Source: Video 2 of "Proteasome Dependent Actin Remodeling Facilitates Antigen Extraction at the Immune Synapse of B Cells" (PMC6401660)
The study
The authors activate mouse B cells (the IIA1.6 lymphoma line and primary spleen B cells) with antigen fixed on beads or glass, block the proteasome with MG-132 or Epoxomicin, and examine actin, the centrosome, lysosomes and antigen uptake.

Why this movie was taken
It shows the treated condition of a pair; Video S1 is the untreated control. A B cell (IIA1.6, according to the methods) expressing LifeAct-mCherry, which labels F-actin, was pre-treated with MG-132 (methods: 5 µM, 1 h) and plated on glass coated with BCR ligand (anti-IgG) and anti-B220. It was imaged by TIRF microscopy (100x, 37°C), so the signal comes from close to the glass. Single greyscale panel, 97 frames, no printed clock or scale bar. The interval is uncertain: the methods say 15 s per frame for 30 min, a figure legend says 10 s per frame for 20 min. The movie is identified from file name and caption.

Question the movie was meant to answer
How do F-actin and the cell's contact area on the antigen-coated glass behave over time when the proteasome is inhibited, compared with an untreated cell?

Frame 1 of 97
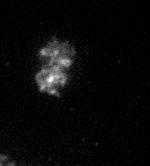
A B cell reads surface-bound antigen by pressing its membrane against it. When anti-IgG on the glass engages the BCR, signalling through Syk, Vav and Rac normally drives Arp2/3 to build branched actin at the margin, spreading the cell so more receptors meet ligand. In untreated B cells, actin is then typically depleted from the centre and concentrated in a peripheral ring, as the centrosome and lysosomes move to the synapse for antigen extraction; contraction can follow. The proteasome could affect this by setting levels of actin regulators and signalling proteins, some near the centrosome. MG-132 blocks that degradation, and the movie asks whether spreading and actin remodelling still proceed.

Here F-actin, reported by LifeAct within roughly 100–200 nm of the glass, marks a contact that is already made but poorly organised. The footprint has two lobes joined by a narrower waist: one is brighter, with a strong central focus and patches near its edge, while the other is fainter, with a few isolated foci. There is no continuous peripheral ring or cleared centre, as expected of an early contact, so this alone does not show a drug effect. The lobes may be one unevenly attached cell or two touching cells; later frames may decide.

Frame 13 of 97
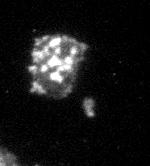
The B cell is spreading in two steps while it builds F-actin across the whole interface rather than only at its margin. Its contact grows by more than half in the first four intervals (about 40–60 s), then hardly enlarges until frame 11 while the waist fills in and the two lobes become one footprint by about frame 9. That favours a single unevenly attached cell, as if membrane between early attachment sites were zipping onto the ligand. Growth resumes by frame 13, and overall the contact widens much more than it lengthens. So proteasome inhibition has not blocked spreading on the ligand here.

LifeAct first intensifies at the focus in the lower lobe, which persists, and then in many further foci across the interior; by frame 13 patches also mark the margin. These are probably Arp2/3-dependent foci like those linked to antigen extraction in other B cells [PMC6917489], though closer membrane apposition would also brighten them. The centre has not cleared and no continuous ring has formed, but only the control can show whether this is a drug effect.

A small separate contact appears by frame 11 and enlarges, either another cell landing or a process of this one.

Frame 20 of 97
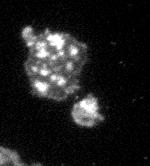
The B cell is remodelling its synaptic actin while it keeps spreading. The central F-actin foci brighten and merge around frames 14–15, then break up and fade by frame 20, while large foci persist or grow nearer the margin. Diffuse LifeAct signal remains where the central foci were, so the membrane probably still lies close to the glass and the foci themselves have disassembled or moved. Actin turnover therefore continues over about 1–2 min despite MG-132. This may be the start of central clearing, but many interior foci remain and no continuous peripheral ring has formed.

The contact enlarges by about a quarter, as fast as its average over the first 12 intervals, so losing central foci does not slow the edge. Part of the gain is a rounded protrusion that emerges at one corner by frame 17 and persists, either a small lamellipodium or a bleb that has gained cortical actin.

The separate contact expands quickly into a rounded footprint with its own actin-rich edge and an off-centre patch. This favours a second cell landing, though a connection above the TIRF zone would be invisible.

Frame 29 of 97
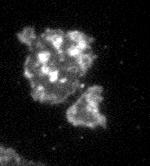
The B cell's actin is consolidating into fewer, larger foci instead of clearing outward. Over about 1.5–2 min, many small interior foci vanish or merge, leaving about four F-actin clusters; one near the centre brightens while the large focus by the lower margin disperses. This weakens my earlier suggestion of central clearing. The dispersal shows that filaments still turn over under MG-132, while sustained local nucleation, or myosin gathering filaments, could maintain the clusters.

Spreading continues most clearly on one flank, where a lobe emerges by frame 21 and widens into an actin-rich lamella by frame 29, beside a growing cluster. This probably reflects local Rac–Arp2/3 activity. Elsewhere the margin has only a thin, discontinuous actin rim.

The neighbouring contact briefly forms an almost complete actin edge around its bright patch at frames 21–22, while a round, actin-rimmed lobe with a dark centre, probably a bleb that has gained cortex, swells from its outer corner. The edge breaks up by frame 24 as the contact extends arms into a rough triangle, its internal patch elongating and dimming. If it is a second, equally treated cell, inhibition does not prevent peripheral actin enrichment, at least transiently.

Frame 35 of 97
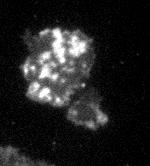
The B cell is accumulating F-actin inside its contact rather than spreading further: over about 1–1.5 min the clusters brighten and enlarge while the main footprint barely grows. The upper cluster elongates into a column from margin to interior as a new focus appears at its outer end by frame 33 and an inner focus, visible from frame 31, joins by frame 35. Because these foci arise nearby before being bridged, local nucleation probably contributes more than myosin simply gathering existing filaments. New clusters also strengthen along the lower margin from frame 32, so the centre is still not clearing into a ring.

Protrusive actin is lost elsewhere. The flank lamella dims from about frame 30, and the corner protrusion fades after frame 31, either by disassembly or by lifting from the glass. The spreading I described on that flank was therefore transient.

The neighbour's upper arm also fades, leaving a patchy actin edge around a dim centre. Actin distribution thus differs between neighbouring contacts, cautioning against attributing either pattern to MG-132.

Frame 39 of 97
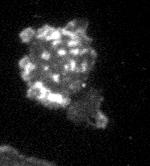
The B cell is shifting F-actin from interior clusters to its margin, the nearest it has come to a peripheral ring. Over about 40–60 s, the upper column thins and breaks from its middle by frame 37, and the large interior clusters shrink to compact foci. Meanwhile the lower marginal clusters fuse into a continuous arc, and the upper and left edges gain broad patches. Diffuse LifeAct signal persists between foci, so the membrane probably remains apposed while local actin disassembles. Freed actin monomers and Arp2/3 could feed marginal nucleation, though the frames cannot show such transfer.

Protrusion resumes too: a new lobe pushes from the upper margin from frame 36, and a rounded one fills with actin at the upper left, where only faint signal remained. My earlier picture of steady interior accumulation was therefore only a phase; MG-132 does not prevent partial redistribution outward.

The neighbour loses most of its edge actin, keeping one bright outer corner over a dim, still-attached footprint.

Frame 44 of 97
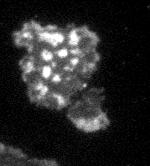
The B cell is rebuilding F-actin at discrete interior sites while its lower marginal arc comes apart, so the near-ring I described at frame 39 was transient. Over about 50–75 s, one interior focus brightens sharply by frame 40, and a faint one beside it almost disappears before growing from frame 42 into one of the brightest. Both stay roughly in place, which favours renewed local nucleation, probably by Arp2/3, over transport of filaments from the margin. Meanwhile the lower arc dims and splits from about frame 41, yet the membrane there remains apposed. The cell is alternating between interior and marginal assembly rather than progressively clearing its centre.

Both upper corners spread modestly, as the left lobe widens and a thin actin-rimmed lamella bulges on the right by frame 44.

The neighbour reactivates its outer edge: from frame 42, actin extends from the bright corner into a broad crescent that advances slightly, leaving the centre dim. Its earlier edge loss was therefore reversible under MG-132, if it is a separate, equally treated cell.

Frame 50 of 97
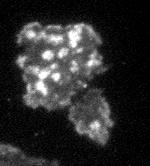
The B cell now keeps a set of long-lived interior F-actin foci while actin at its edge turns over faster. Over about 60–90 s, the central-left foci stay nearly in place, varying in size and brightness, which suggests that nucleation at stable sites balances disassembly. What marks those sites is unknown; clustered BCRs are one possibility, but in other B cells such foci also form without BCR stimulation [PMC6917489]. This is not universal: the foci on the right blur into a weak band by frames 47–48, and one partly re-forms by frame 50. Interior and marginal assembly now coexist, so my idea that they alternate was too simple.

At the margin, the right flank builds an actin-rich protrusion from frame 46 and a thin spike by frame 48 that is fading by frame 50. The left edge loses one patch and gains another slightly farther out, while the lower marginal cluster disperses.

The neighbour pushes its front outward into a blunt point without its rear retracting, so it spreads rather than migrates. Its crescent breaks up as a compact focus forms behind the front by frame 49, showing that edge actin can give way to focal actin there too.

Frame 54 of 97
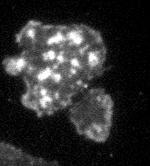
The B cell is extending its edge on two sides while most interior F-actin foci hold their positions. Over about 40–60 s, the left marginal patch swells outward into a rounded, actin-filled lobe by frame 53, then concentrates actin at its base. Actin throughout the growing lobe favours polymerisation-driven protrusion, though a bleb that quickly recruited cortex could look similar at this sampling. Just below it the margin draws inward, so contact gain and loss are local.

On the right, membrane fills the notch between two protrusions by frame 52, leaving a smooth, thin actin rim outside the bright cluster. The spike there is still faintly present, so it was not simply fading at frame 50. The large lower-left focus disperses by frame 52 and new foci form lower down by frame 54, another sign of turnover under MG-132.

The neighbour blunts its pointed front, loosens its focus and regains a more continuous outer actin edge, again reversing the edge-to-focus shift.

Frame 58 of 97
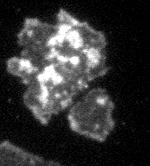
The B cell is joining its separate interior F-actin foci into larger networks, away from the cleared-centre arrangement. Over about 40–60 s, the two upper clusters widen and fuse into an arch by frame 57, the central foci link into a chain, and the pair below them merges by frame 58. The original foci stay roughly in place while signal fills the gaps, so new filaments growing around existing sites explain this better than wholesale myosin-driven gathering. The cores are probably Arp2/3-branched; the bridges could be too, or could be formin-made fibres, which in other B cells grow out of foci and transiently connect them, while blocking myosin II only modestly reduces foci [PMC6917489].

The upper network also reaches the margin at frame 56, just where a pointed, actin-rich protrusion then grows, suggesting that one local zone of polymerisation feeds both. Another point extends below, while the upper-left focus fades and the left lobe loses actin behind its rim and draws back slightly. The margin is becoming more jagged rather than evenly spread.

The neighbour builds a compact focus yet keeps a nearly complete, uneven actin rim around a dim centre, so focal and edge actin can coexist there too.

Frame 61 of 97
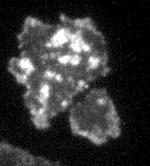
The B cell is taking apart the interior networks it had just joined, so the consolidation I described at frame 58 was brief. The upper arch first extends toward the right-hand cluster, linking with it by frame 59. By frame 61 that link is gone and the arch has thinned at its apex. The merged lower pair shrinks back to two small foci near their earlier positions, and the left end of the central chain fades. Over about 30–45 s, the bridges are lost while the cores survive. This fits short-lived filaments around more persistent nucleation sites, with disassembly probably by cofilin-like severing still working under MG-132.

Protrusion moves along the margin: the pointed upper extension withers to a remnant as actin builds beside it into a blunt lamella. The lower point broadens and advances, while the right spike shortens.

The neighbour loses much of its focus and thickens its outer rim as it spreads away from the main cell. Its facing edge stays weak, perhaps because the larger contact limits spreading there.

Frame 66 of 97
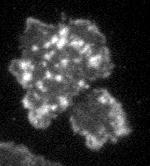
The B cell is now breaking its large F-actin networks into smaller foci, extending the disassembly that began around frame 61. Over about 50–75 s, the upper clusters thin and split into a chain of puncta, the central pair shrinks and dims, and the left cluster divides in two by frame 66. The pair below rejoins at frames 63–65, then separates near its original positions, supporting short-lived bridges between durable sites. But the elongated lower-left cluster mostly disperses between frames 62 and 63, so not every core survives, as I implied. Severing and debranching probably outpace local nucleation in places, while new foci at upper left and lower left by frame 65 show that nucleation continues under MG-132.

Lower marginal actin extends into an arc by frame 66, and the right spike widens into a lamella, but scattered interior foci still prevent clearing.

The neighbour advances its outer edge behind a broad actin band and extends a rounded lower lobe, keeping a dim centre and weak facing edge.

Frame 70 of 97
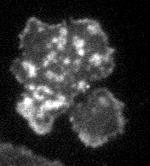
The B cell is concentrating actin assembly at its lower pole, so the network breakup I described at frame 66 was not cell-wide. Over about 40–60 s, the lower-left margin swells outward into an actin-rich fan, most clearly from frame 68. The lobe below extends with an actin rim while a dense band strengthens across its base. New foci appear just inside from frame 68 and lengthen into a small arc by frame 70. Edge and interior growing together suggest a local rise in Rac–Arp2/3 activity, although myosin could be compacting the band.

Elsewhere turnover continues under MG-132: the upper clusters thin, while the central pair fuses into a bar at frame 68 and then dims as one, so these foci are less independent than I proposed.

The neighbour fills the notch between its lower lobe and outer edge, then loses its broad actin band and most of its focus. Its outer corner draws in slightly, leaving a rounder, dim-centred contact with a thinner, uneven rim, the more ring-like of the two.

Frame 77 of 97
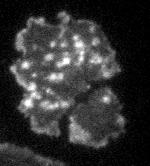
The B cell is switching off its lower-pole actin burst while starting protrusions elsewhere. The fan first goes on filling, peaking at about frames 72–74 as the lobe widens toward the neighbour, then loses roughly a third of its signal in three intervals (30–45 s) and draws in at its left margin, leaving a thin-rimmed lobe that stays attached. The dense band at the lobe's base breaks into clumps by frame 73, re-forms by frame 75, then thins, so any compaction by myosin was not lasting. In the interior, the upper-left cluster resolves into puncta while central foci become brighter and more compact, still without clearing.

At the upper margin, a thin spike seen at frames 72–73 is replaced by a rounded knob by frame 75, joined to the interior by an actin strand. It is either a polymerisation-driven protrusion or a bleb with recruited cortex. Actin also thickens along the upper-left and lower-right edges.

The neighbour loses its focus, then rebuilds it from frame 75, and forms a broad actin patch on its lower facing edge by frame 77. This weakens my suggestion that the larger contact limits spreading there.

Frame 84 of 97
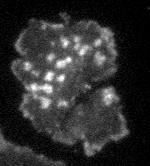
The two contacts are closing the gap between them through a short-lived burst of actin assembly. Over about 70–105 s, the neighbour's lower facing patch extends toward the main B cell's lower lobe and meets it by frame 79, enclosing a small unattached pocket that fills by frame 81. F-actin there is strongest at frames 80–81, then falls by more than half by frame 84 while the membrane stays apposed, so the protrusive network probably disassembles once the space is covered. A faint dark seam higher up favours two abutting cells, but where they join the border is unclear, so one cell with a connection above the TIRF zone remains possible.

The main cell's lower dense band shrinks to separate foci, the upper knob fades from frame 81, and edge actin builds along the upper right flank. Its rim is thinner and more continuous in places, yet compact interior foci persist, so the centre still does not clear. The neighbour instead enlarges its focus at the upper tip from frame 82 and pushes out a new lower point.

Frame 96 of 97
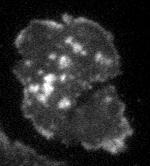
The B cell is sorting its F-actin into a thin marginal rim and a compact group of interior foci, with a largely focus-free belt between them across its upper half. Over about 2–3 min the upper-right focus briefly joins the flank band at frame 86, then fades by frame 90. The flank band itself moves down into a pointed protrusion at frames 88–90, which rounds off by frame 96, leaving a smooth, thin rim. Inside, the upper foci regroup into a diagonal chain, and those at lower left fuse into a column by frame 96. Renewed nucleation at persistent sites, with some myosin gathering, could produce this.

Diffuse F-actin between the foci has fallen by about 40% since frame 57, but the rim by only a quarter. Bleaching would dim both alike, so the network is partly clearing while the foci resist. Contact area has plateaued without contracting, and the centre still holds the brightest actin; only the control can show whether that is a drug effect.

The neighbour fills its lower notch by frame 88, loses its upper focus from frame 92, and builds a broad outer-corner patch by frame 96. The upper seam persists, further favouring two abutting cells.

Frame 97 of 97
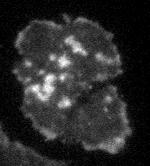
The B cell is still bridging its existing F-actin foci as the movie ends, while its contact area stays unchanged. In this single 10–15 s interval, the upper diagonal chain fills into a nearly continuous bar, the lower-left column joins the focus beside it into a hooked cluster, and the right cluster reaches the flank margin. The cores barely move, so new filaments in the gaps, Arp2/3-branched or formin-made, explain this better than myosin gathering, and earlier bridges of this kind proved short-lived. The upper knob dims further, and the neighbour's outer-corner patch weakens while actin along its outer edge becomes more continuous.

Over the whole movie, the MG-132-treated cell enlarges its contact about fivefold, in steps up to about frame 76, then holds it without contracting while actin turns over at the edge and interior. It ends with a thin, uneven rim and bright interior foci, not a stable ring around a cleared centre. Impaired clearing would fit proteasome inhibition, but the neighbour's dimmer centre shows how variable this is, and only comparison with untreated cells can establish an effect on spreading or clearing.

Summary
A B cell reads immobilised antigen by turning BCR signalling into actin assembly, normally through Rac and Arp2/3, which spreads its membrane. In untreated naive B cells on stiff substrates such as glass, actin then typically clears from the centre into a peripheral ring [PMC6917489]. Here the MG-132-treated cell enlarged its contact about fivefold, in steps: quickly to frame 5 (about 40–60 s at 10–15 s per frame), pausing to frame 11 as its two lobes joined, growing again to frame 29, pausing to frame 35 (6–8.5 min), then growing to a plateau by about frame 76 (12.5–19 min) that it held to frame 97 (16–24 min). LifeAct foci formed throughout the interior, built a column by frame 35 and arches near frame 58 (9.5–14 min), then broke apart. Lobes and spikes formed and withdrew, a near-ring at frame 39 was lost, and a lower-pole actin burst peaked near frames 72–74. From about frame 57 the diffuse actin between foci faded more than the rim, but bright interior foci remained at the end. The adjacent contact, probably a second cell, kept a dimmer centre and more peripheral actin. A third cell, cut off at the corner of the field, also spread, with few foci in the part seen.

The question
Under MG-132 the B cell still spreads and does not contract; its F-actin stays dynamic but never settles into a stable ring around a cleared centre. Against the untreated cell of Video S1, three differences stand out. The control spreads with broad, smooth, actin-filled lobes rather than local lobes and spikes, and its contact becomes larger; if scale and frame rate match, the treated cell ends at roughly half the control's area, though the control's footprint includes contacts that merge with it and may be other cells. The control's interior foci are small puncta, while the treated cell's are about twice the area or more and hold more of the interior signal. The control's pattern also changes faster: five frames apart, its interior correlates about 0.4 (frames 9–30) against about 0.65 in the treated cell. The control, however, does not form a lasting ring around a cleared centre either, and its middle frames are blurred, so failed clearing cannot be blamed on the drug. Large, slowly changing actin clusters and reduced spreading would fit proteasome inhibition: in related work, proteasome-rich spots at the synapse were poor in F-actin unless MG-132 was added, and the wider spreading after Ecm29 silencing was described as contrary to the effect of inhibiting the proteasome [PMC8155528]. One cell per condition, and a neighbour with fewer foci under the same treatment, make this suggestive only.

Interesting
Interior foci often outlast the bridges joining them (frames 58–61 and 63–66), though some cores disperse. The cores could be Arp2/3 sites and the bridges formin-made fibres, as seen in other B cells, where foci also form without BCR stimulation [PMC6917489]. I am fairly sure of the pattern, not its cause. Co-imaging BCR and Arp2/3, with CK-666, a formin inhibitor or blebbistatin added, would separate these.

Neighbouring contacts under the same treatment organise actin differently (frames 54–97). They could differ in landing time, signalling strength, LifeAct level or residual proteasome activity. The difference is clear, but two cells are only probable. A membrane dye and a proteasome-activity probe, followed from landing in many cells, would test this.

A small punctum stays at the notch between the contacts in frames 35, 54, 70 and 97. It could be a durable adhesion or membrane tether, or a particle carried along. I am unsure; membrane and integrin labelling with three-dimensional imaging and photobleaching could distinguish these.

